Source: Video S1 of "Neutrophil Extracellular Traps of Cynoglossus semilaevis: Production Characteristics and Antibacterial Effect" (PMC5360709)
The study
The authors isolate neutrophils from the head kidney of tongue sole (Cynoglossus semilaevis, a flatfish), stimulate them with the chemical PMA or with fish bacterial pathogens, and study neutrophil extracellular traps (NETs), web-like material released by neutrophils and known from mammals.

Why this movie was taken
It is part of the basic characterisation of the NETs. Neutrophils were treated with PMA, stained with Sytox Green and incubated with DNase I, an enzyme that degrades DNA, under a fluorescence microscope. Green is Sytox Green, a DNA-binding dye that does not cross intact cell membranes. Single panel, one colour. No clock or scale bar is visible in the frames supplied, and the frame interval and total duration are not stated. The text at the top ("Digital Media Converter Pro Trial Version, Please Purchase") is a software watermark, not data.

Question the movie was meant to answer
What, if anything, happens to the Sytox Green-stained material during incubation with DNase I?

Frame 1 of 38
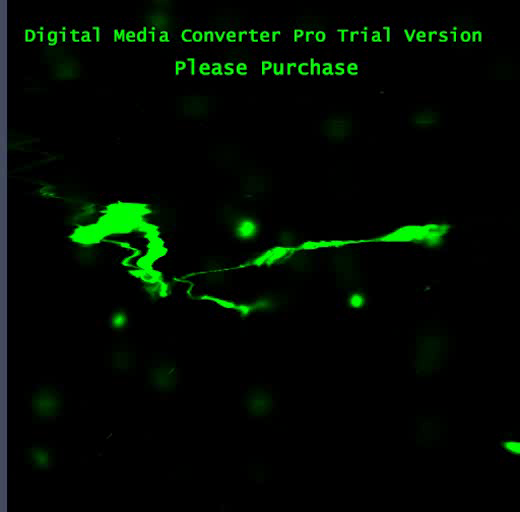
Tongue sole neutrophils stimulated with PMA have released DNA into the medium, and the experiment asks whether that DNA holds the released material together. In mammalian neutrophils, PMA activates protein kinase C and usually the NADPH oxidase; the chromatin then decondenses, mixes with granule proteins and histones, and spills out as the membrane ruptures, forming a web that can trap bacteria. Sytox Green reports only DNA it can reach, meaning extracellular chromatin or nuclei in cells whose membranes have failed, so intact neutrophils would be invisible here. DNase I cuts the DNA backbone; if DNA is the scaffold, strands should thin, break and disperse.

At this point the chromatin is still largely in long, continuous structures many cell diameters in length: a dense mass tapering into a thick cord, and a thin fibre that widens into frayed bundles and forks into a second branch. Stretching of sticky, decondensed chromatin, perhaps by flow, probably produced these cables. Their zigzag edges may reflect swaying during image scanning rather than true folds. The compact round spots are probably nuclei of permeable cells, with fainter ones out of focus. The narrow gap between cord and fibre could be an early cut, but one frame cannot show that, nor how long DNase I has been present.

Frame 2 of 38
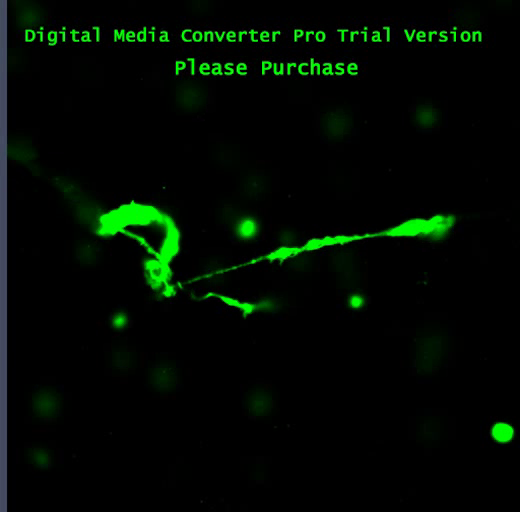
The released chromatin is moving as a flexible, loosely anchored web, with no clear loss of DNA yet. The nearby round nuclei stay in place, so the web itself has shifted rather than the whole field. The zigzags have gone, leaving a smooth arched cord, which supports the earlier reading that they came from swaying during scanning. For the same reason, the mass's narrower outline cannot be taken as digestion.

The long fibre now runs straight and beaded toward the cord, as if under tension, so DNA too thin to see may still bridge the small gap. Beads could be clumps of less extended chromatin along a stretched strand. The lower branch is the best candidate for a cut: its link to the fork has faded to almost nothing. DNase I could have severed it there, but stretching or a shift out of focus would look similar. A brightly stained round cell or nucleus, only partly visible before, probably drifted in with the fluid.

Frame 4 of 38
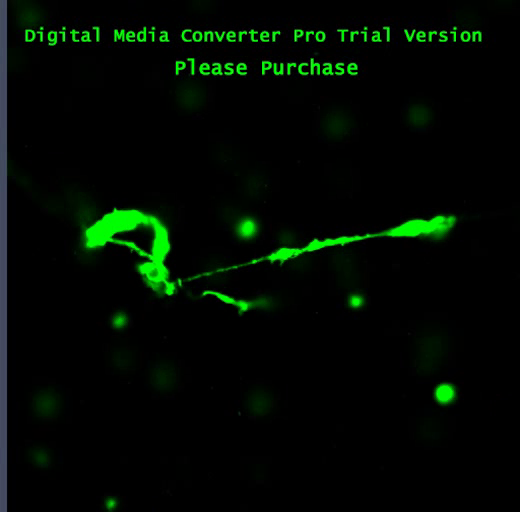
The chromatin web is still holding together, but its large mass now swings more freely. Mass and cord have pivoted away from the long fibre, while the cord's lower end has barely moved and still faces the fibre's tip across the narrow gap. That hinge-like motion fits a remaining tether there, probably DNA too thin or dim to see. A blurred strand trailing from the mass's far end has faded, so a restraint there may have been cut, though it may only have moved out of focus. The round body's continued drift and a new small body's arrival show that fluid flow could supply the force.

The lower branch's link has faded further, and most of its curled proximal end is now lost, which modestly strengthens the case for DNase I cutting there. Its thicker part has hardly moved, so it is probably held elsewhere. The thick cables and stationary nuclei show no clear loss of Sytox-stained DNA, so any digestion so far is limited to thin strands.

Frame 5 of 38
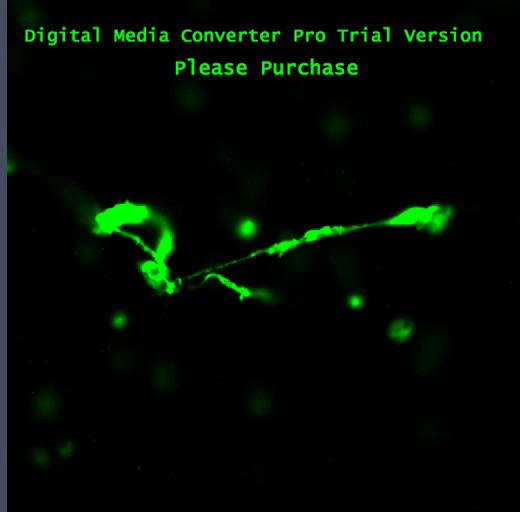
The chromatin web is still bending as a connected structure, and two suspected cuts now look doubtful. The blurred strand trailing from the mass is visible again, and the lower branch's curled inner end has reappeared, reaching back toward the fork. The earlier fading there was therefore probably movement out of focus rather than DNase I cutting. The long fibre and lower branch have shifted the same way while the cord's lower end stays put, as expected if they are tethered near it.

Two free bodies have apparently drifted by similar distances in the same direction, so flow is the likely driver. The larger one, if it is the same cell, now looks dimmer and mottled, which could reflect tumbling, refocusing or chromatin loss.

Two places may be weakening: the arch between mass and cord is dimmer, and the fibre's middle bundle is shorter, leaving a thinner stretch toward the outer clump. Both fit early digestion, but defocus or recoil of stretched chromatin could explain them equally well.

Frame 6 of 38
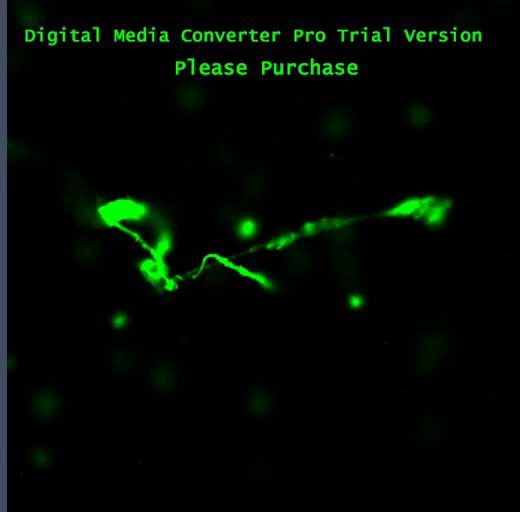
The chromatin web is still joined and still swinging, and its long fibre now carries visibly less Sytox signal. The fibre's middle bundles have become dim and patchy and its outer clump less solid, while nearby anchored nuclei keep their brightness, so bleaching or a focus change across the whole field is unlikely. DNase I may be thinning the fibre. However, its edges have also softened while the lower branch has sharpened, so the two strands have probably moved through the focal plane in opposite directions, and defocus could explain much of the dimming.

The lower branch has swung up across the fibre as one continuous strand, which further weakens the case that it was cut. Its curved inner end reaches toward the cord's tip, so the earlier "fork" may really be two strands tethered near the same place. The arch has dimmed again, but a sharp straight strand still links mass and cord. The mottled body is no longer distinct; a faint patch behind the fibre's middle, in line with its drift, is probably the same cell passing out of focus.

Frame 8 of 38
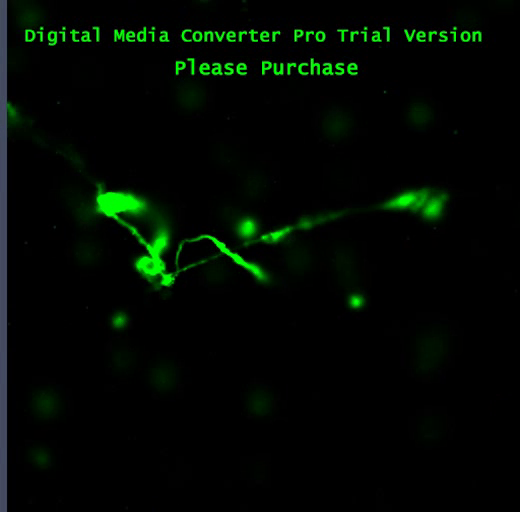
The released chromatin is still one tethered web, and its hidden connections have now come into view. The long fibre's inner stretch appears as a nearly continuous thin line reaching the cord's lower tip, so the gap suspected earlier of being a DNase I cut was most likely intact DNA too thin or out of focus to see. The lower branch bows into a tall loop, and its thin inner leg comes down beside the same tip. That supports a shared attachment there, although two strands crossing in projection would look similar.

The loop, the mass and, slightly, the tip itself have moved the same way, toward the mass's trailing strand, which is visible again out to the field edge. Fluid drag on slack, flexible chromatin probably explains this.

The fibre's outer middle bundle is dimmer and more blurred, while its inner bundle is compact and sharp and the anchored nuclei are steady. Local digestion remains possible, but tilt out of focus fits as well. No strand has clearly been severed.

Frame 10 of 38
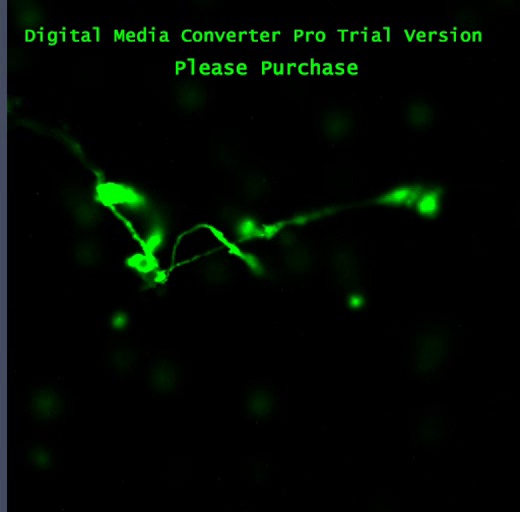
The released chromatin is drifting as one connected web, and no strand has clearly been cut. The mass, cord tip, loop and long fibre have all moved steadily toward the mass's trailing strand, while the separate nuclei stay in place. The tip now moves too, so it is probably a junction between strands or a yielding attachment rather than the fixed hinge suggested earlier.

The loop's inner leg and the fibre's thin inner stretch stay together at that tip as it moves, which strengthens the case for a real junction over a chance crossing. The fibre keeps nearly the same overall length, and its outer clump shifts with it, so the fibre is being carried along rather than obviously stretched. Flow, or pull through the trailing strand, could do this.

The fibre's inner bundle now meets a stationary nucleus, through adhesion or simple overlap. The loop's outer end is more blurred, but defocus explains that as well as DNase I digestion does.

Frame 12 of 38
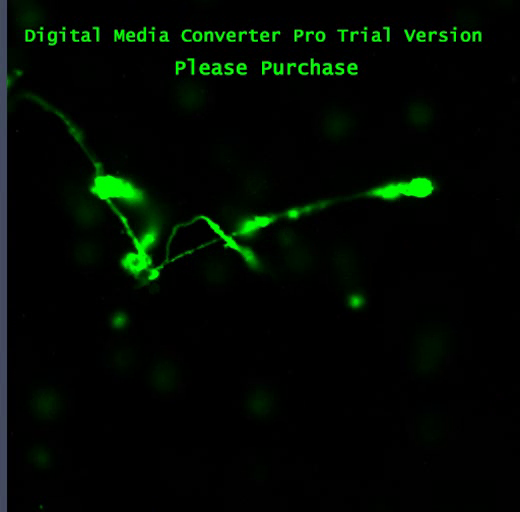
The web is still connected and still drifting, and DNA thought to be thinning has come back into view. The long fibre's outer clump is again bright and compact, with its loose pieces drawn into line, and the middle beads are sharper, while the separate nuclei keep their positions and, if anything, dim slightly. Cut DNA would not regain its Sytox signal this way, so the earlier dimming of this fibre was probably mostly movement out of focus rather than DNase I digestion.

The fibre keeps its length, but its outer end swings farther than its inner end at the cord tip, so the tethered strand pivots while being carried toward the trailing strand. That strand has also sharpened into a continuous cable, which suggests that connection is intact too.

The chromatin at the cord's lower end is the exception: it now looks less solid, more like a ring with fragments. Loosening by DNase I is possible there, but rotation or defocus could explain it. No strand has clearly broken.

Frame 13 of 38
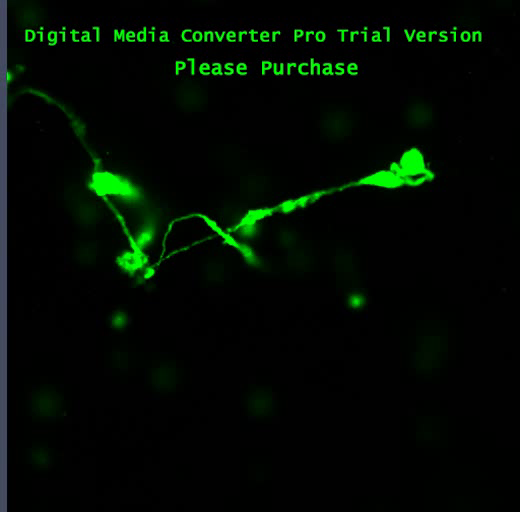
The web is still one connected, drifting structure, and its outer clump has opened into parts that remain joined. A dense, rounded lobe, probably a decondensed nucleus or tightly packed chromatin, has swung sideways off the fibre's line, exposing thin strands looped between it and the tapered clump. DNase I cutting some crosslinking DNA could free the lobe this way, but flow turning a loosely attached lobe into a new view would look the same. The Sytox signal there has not dropped.

The fibre between the cord tip and the tapered clump keeps its length, and its beaded middle is now sharp and continuous, which again favours defocus over digestion for its earlier dimming. As it pivots, the inner bundle slides off the blurred nucleus beneath it, so their contact was probably just overlap, not adhesion.

The chromatin at the cord's lower end looks more granular, as the last frame hinted; it remains the better candidate for loosening, though rotation is not excluded.

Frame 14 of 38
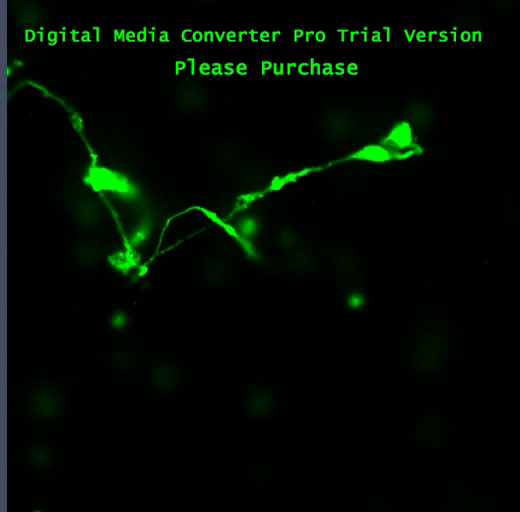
The web remains connected, but the chromatin of the long fibre's inner bundle has loosened in appearance: what looked like a solid bundle is now a small open mesh with a dim centre. Its edges and the neighbouring beads are sharp, so defocus explains this less well than it did the earlier dimming. DNase I cutting within the bundle, unfolding under tension or rotation are all possible. Some of the lost brightness was also the nucleus beneath it, which has stayed in place and is now clearly separate, confirming there was no adhesion.

The thin DNA between the cord tip and this bundle is fainter and slightly longer, while the fibre beyond keeps its spacing. Stretching of this slender segment as the outer fibre swings away would fit, but it could also be tilting or losing DNA. It is a likely weak point, though still traceable.

The dense outer lobe stays joined to the tapered clump, and the trailing strand is sharper and continuous, so neither has been released.

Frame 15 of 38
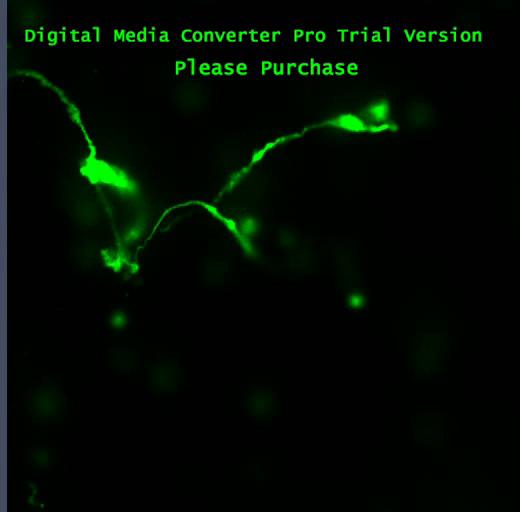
The long fibre is probably losing its hold on the cord tip, the strongest sign of DNase I cutting so far. Its thin inner DNA, traceable to the tip a frame ago, has faded to a faint stub that stops short of it, while the nearby loop stays sharp and the two nuclei standing clear of the web keep nearly all their brightness. The fibre beyond has gone from nearly straight to bowed as its outer part sweeps toward the trailing strand's side, as expected if tension has dropped. A tilt out of focus could still hide an intact link, as has happened before here.

The straight strand between mass and cord tip has also dimmed, and the tip chromatin looks smaller and more ragged, which fits digestion but also rotation. The loop's inner leg still approaches the tip, and the trailing strand remains continuous. The dense lobe's fading comes with blur, so defocus is likely. A thin, kinked DNA thread has drifted into view from outside the field, apparently free, though its origin is unknown.

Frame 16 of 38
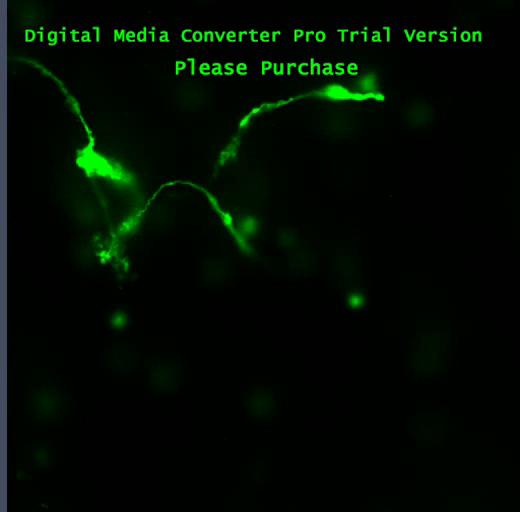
DNase I is now probably breaking up the chromatin at the cord tip, the web's junction. What was a compact ringed clump has become scattered granules with dark gaps between them, and the straight strand up to the mass is fainter. The granules are crisp and the two isolated nuclei hold their place and brightness, so fragmentation fits better than defocus or rotation. The round nucleus beside the loop's outer end, however, has lost over a quarter of its signal in two frames without visibly spreading, so some nuclear DNA may be yielding too.

The long fibre now behaves as if released from that junction. Its inner end has swung away with the rest of the strand, farther than the tip has moved, and the faint line beneath the loop, perhaps its last link, is reduced to a short dim trace under the crest. The fibre bends more sharply, and its inner bundle is more frayed and mesh-like, consistent with lost tension and local digestion.

The loop's inner leg now joins a granular patch beside the tip, probably the blurred chromatin seen there before, so its attachment has shifted but not clearly broken. The trailing strand remains continuous, and the dense mass keeps its signal, so thin or open chromatin appears to be yielding first.

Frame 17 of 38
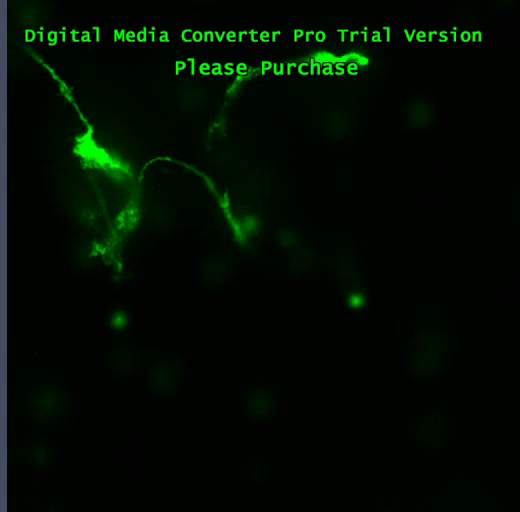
DNase I digestion now looks widespread: thin and open chromatin is turning granular in several parts of the web at once. The long fibre's inner bundle has shrunk to a dim, ragged wisp, its middle has gone from solid beads to speckled material, and the loop's compact bead has frayed, with a short spur. The trailing strand and the mass's edge are rougher too. Crisp grain amid lost signal, while the two isolated nuclei stay steady, favours cutting over defocus, though movement still contributes. A faint Sytox haze is building around the web, probably DNA fragments entering solution, and the nucleus beside the loop's outer end loses another quarter of its signal.

The long fibre's inner end has again travelled several times farther than the crumbling cord tip, which supports its release. It keeps its curve, so what remains still holds together.

The loop's inner leg now turns sharply beside the mass's tapered end, with only a hazy strand leading down to the granular patch. The loop may therefore be held by the arch as well as by that patch, as the last note assumed. The mass and tapered outer clump stay bright, probably because DNase I reaches packed chromatin more slowly.

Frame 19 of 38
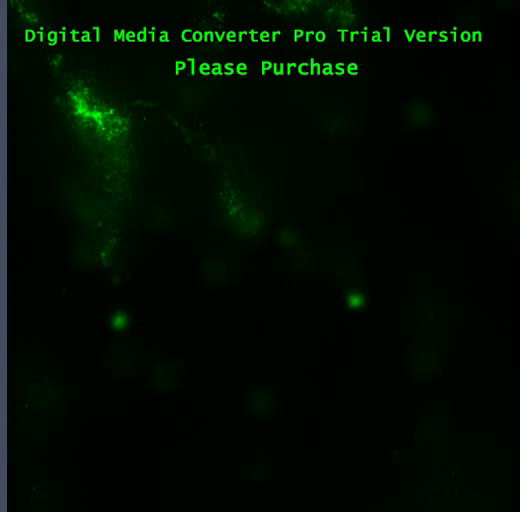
DNase I has now taken the chromatin web past the point of holding together. The thin parts fail first: the loop breaks into separate pieces at its crest and along its outer limb, and the trailing strand's neck at the mass fades. The arch and cord tip then dissolve into a speckled haze, and the long fibre's dense outer clump becomes granular at the field edge. Granular clouds entering far from the web suggest that other released chromatin is breaking up too.

Much of the DNA is being dispersed rather than lost from view. Bright, compact Sytox signal falls by about a third, but the field's summed signal hardly changes because a diffuse glow rises, even far from the web. Bleaching would lower both. In other work, Sytox-stained DNA–histone webs also leave glowing degradation products in solution (PMC9959986). Slow weakening followed by collapse fits accumulating nicks: a strand holds until enough lie close together to sever it. The remaining grains may be DNA shielded by histones or granule proteins.

Packing gives only a brief delay, since the mass has also lost its solid core. Nuclei differ: the two isolated ones hold nearly all or most of their brightness, whereas the one beside the loop's outer end fades into the haze in place, so its DNA was probably accessible as well.

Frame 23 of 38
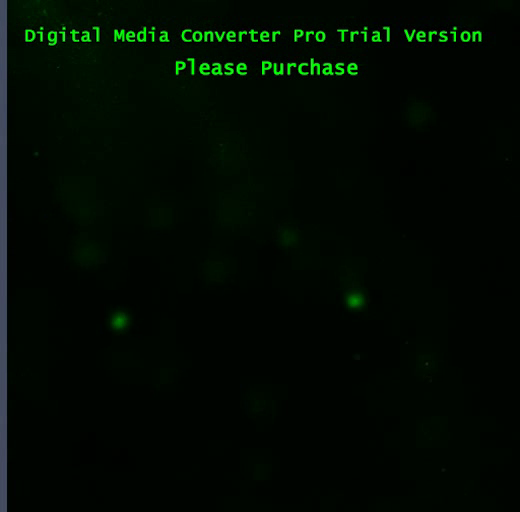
DNase I has now cleared almost all the extracellular chromatin from view, so DNA was evidently the scaffold of these PMA-induced traps. The loop's limb breaks into scattered grains, and the haze where the cord stood thins away within the same short period, while the faint glow far from the web stays about level. The fragments are therefore probably spreading through the fluid. Loss before these remnants could drift out favours continued cutting into fragments too short or dilute to see, though some blurring adds to it.

The dense mass is different: it frays and dims but leaves the field still stained, so its final disappearance is not proof of complete digestion. It travels about as fast, and in nearly the same direction, as a single free grain, suggesting that it is now carried by fluid with little restraint from the web.

The two isolated in-focus nuclei stay in place and lose only about a tenth of their signal. The nucleus that stood beside the loop is gone, and several blurred ones lose half or more. Some nuclear DNA is therefore shielded, by compaction or surrounding cell remnants, but not all of it; shifts in focus could add to the losses among the blurred nuclei.

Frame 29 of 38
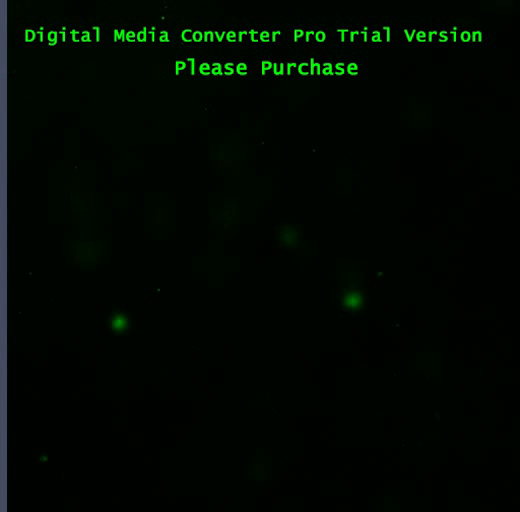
The extracellular chromatin does not come back, which is what complete breakdown of the web predicts. Earlier strands that had only tilted out of focus returned within a few frames, but here the residual haze keeps thinning, though a faint glow remains with scattered small grains. These grains drift separately in much the same direction the dense mass took. Some enter from outside the field and pass the nuclei without lingering, so fluid is still moving and no visible strands remain to catch them. They are probably digestion-resistant chromatin or debris, possibly from other webs.

The two bright nuclei stay essentially in place and stained, so Sytox can still report DNA here and the loss of the web is not a failure of the dye. One becomes slightly brighter and sharper while the other dims and softens, as a slow tilt or focus drift would produce. The field's total signal falls by about a third over the same period, so the haze is probably being diluted or washed away rather than only bleached. Most blurred nuclei fade further, some to background, but one holds steady. Focus drift or DNase I entry at different rates could explain that. Nuclei can therefore resist far longer than the released DNA, but they do so unequally.

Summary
PMA-stimulated tongue sole neutrophils have released chromatin that forms a flexible web, with dense masses joined by strands many cell diameters long. In frames 1–13 the web swings and drifts, probably in fluid flow, but stays connected. Most early dimming reverses, so those strands had tilted out of focus rather than been cut. From about frame 14 the open chromatin loosens. By frames 15–16 the long fibre has probably come free of the cord tip, which crumbles into granules, and by frame 17 graininess is widespread. The web collapses by about frame 19, and almost all of it is gone by frame 23. As the strands vanish, a diffuse Sytox glow spreads through the field, so much of the DNA is first dispersed rather than made invisible. It levels off around frames 20–23 and then thins, falling by more than half by frame 38. No web returns through frame 38, where two bright nuclei, a few faint ones and drifting grains remain. DNase I nicks probably accumulate until strands lose strength and release small fragments. Dense chromatin outlasts thin strands only briefly. No real times can be given, because the frame interval is unknown.

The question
The Sytox-stained web fragments and disappears during incubation with DNase I, which supports DNA as its structural backbone. The movie shows the loss clearly (intact in frames 1–13, granular in 16–17, collapsing in 19, nearly cleared by 23, still absent in 38) but shows its cause only partly. Between frames 17 and 19 bright, compact signal falls by about a third while the field's summed signal stays level, which fits fragmentation and argues against bleaching or dye failure. Two isolated nuclei also remain stained. They lost over a third of their signal before frame 14, probably by bleaching, but little during the collapse. Salmon traps are likewise removed by DNase I against an untreated control (PMC8653909). Here, however, the dense mass left the field still stained, no enzyme-free control is shown, and the time of DNase I addition is unknown. Sytox also cannot show whether proteins of the web persist after its DNA is lost.

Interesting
Nuclei differ in persistence. Two remain stained to the end, but a third, bright through frame 12, fades in place from about frame 13 and is gone by about frame 22. It keeps its size until about frame 17, so accessible DNA being digested is more likely than defocus; confidence is moderate. Several blurred nuclei fade over the same period. Z-stacks with a membrane marker, with and without DNase I, would test this.

The web stays connected for a long time, then fails within a few frames. This could reflect accumulating nicks or late enzyme arrival. The near-synchronous loss of several nuclei and the granular clouds entering from elsewhere suggest a field-wide change but do not separate these causes. Timed addition at several DNase I doses, with a fluorescent tracer marking enzyme arrival and flow held constant, would.

Digestion leaves grains as well as a haze. Histones or granule proteins may shield short stretches of DNA; this is moderately likely, though some grains drifted in and may be debris. Staining for histone and myeloperoxidase, and adding protease before or with DNase I, would test it.

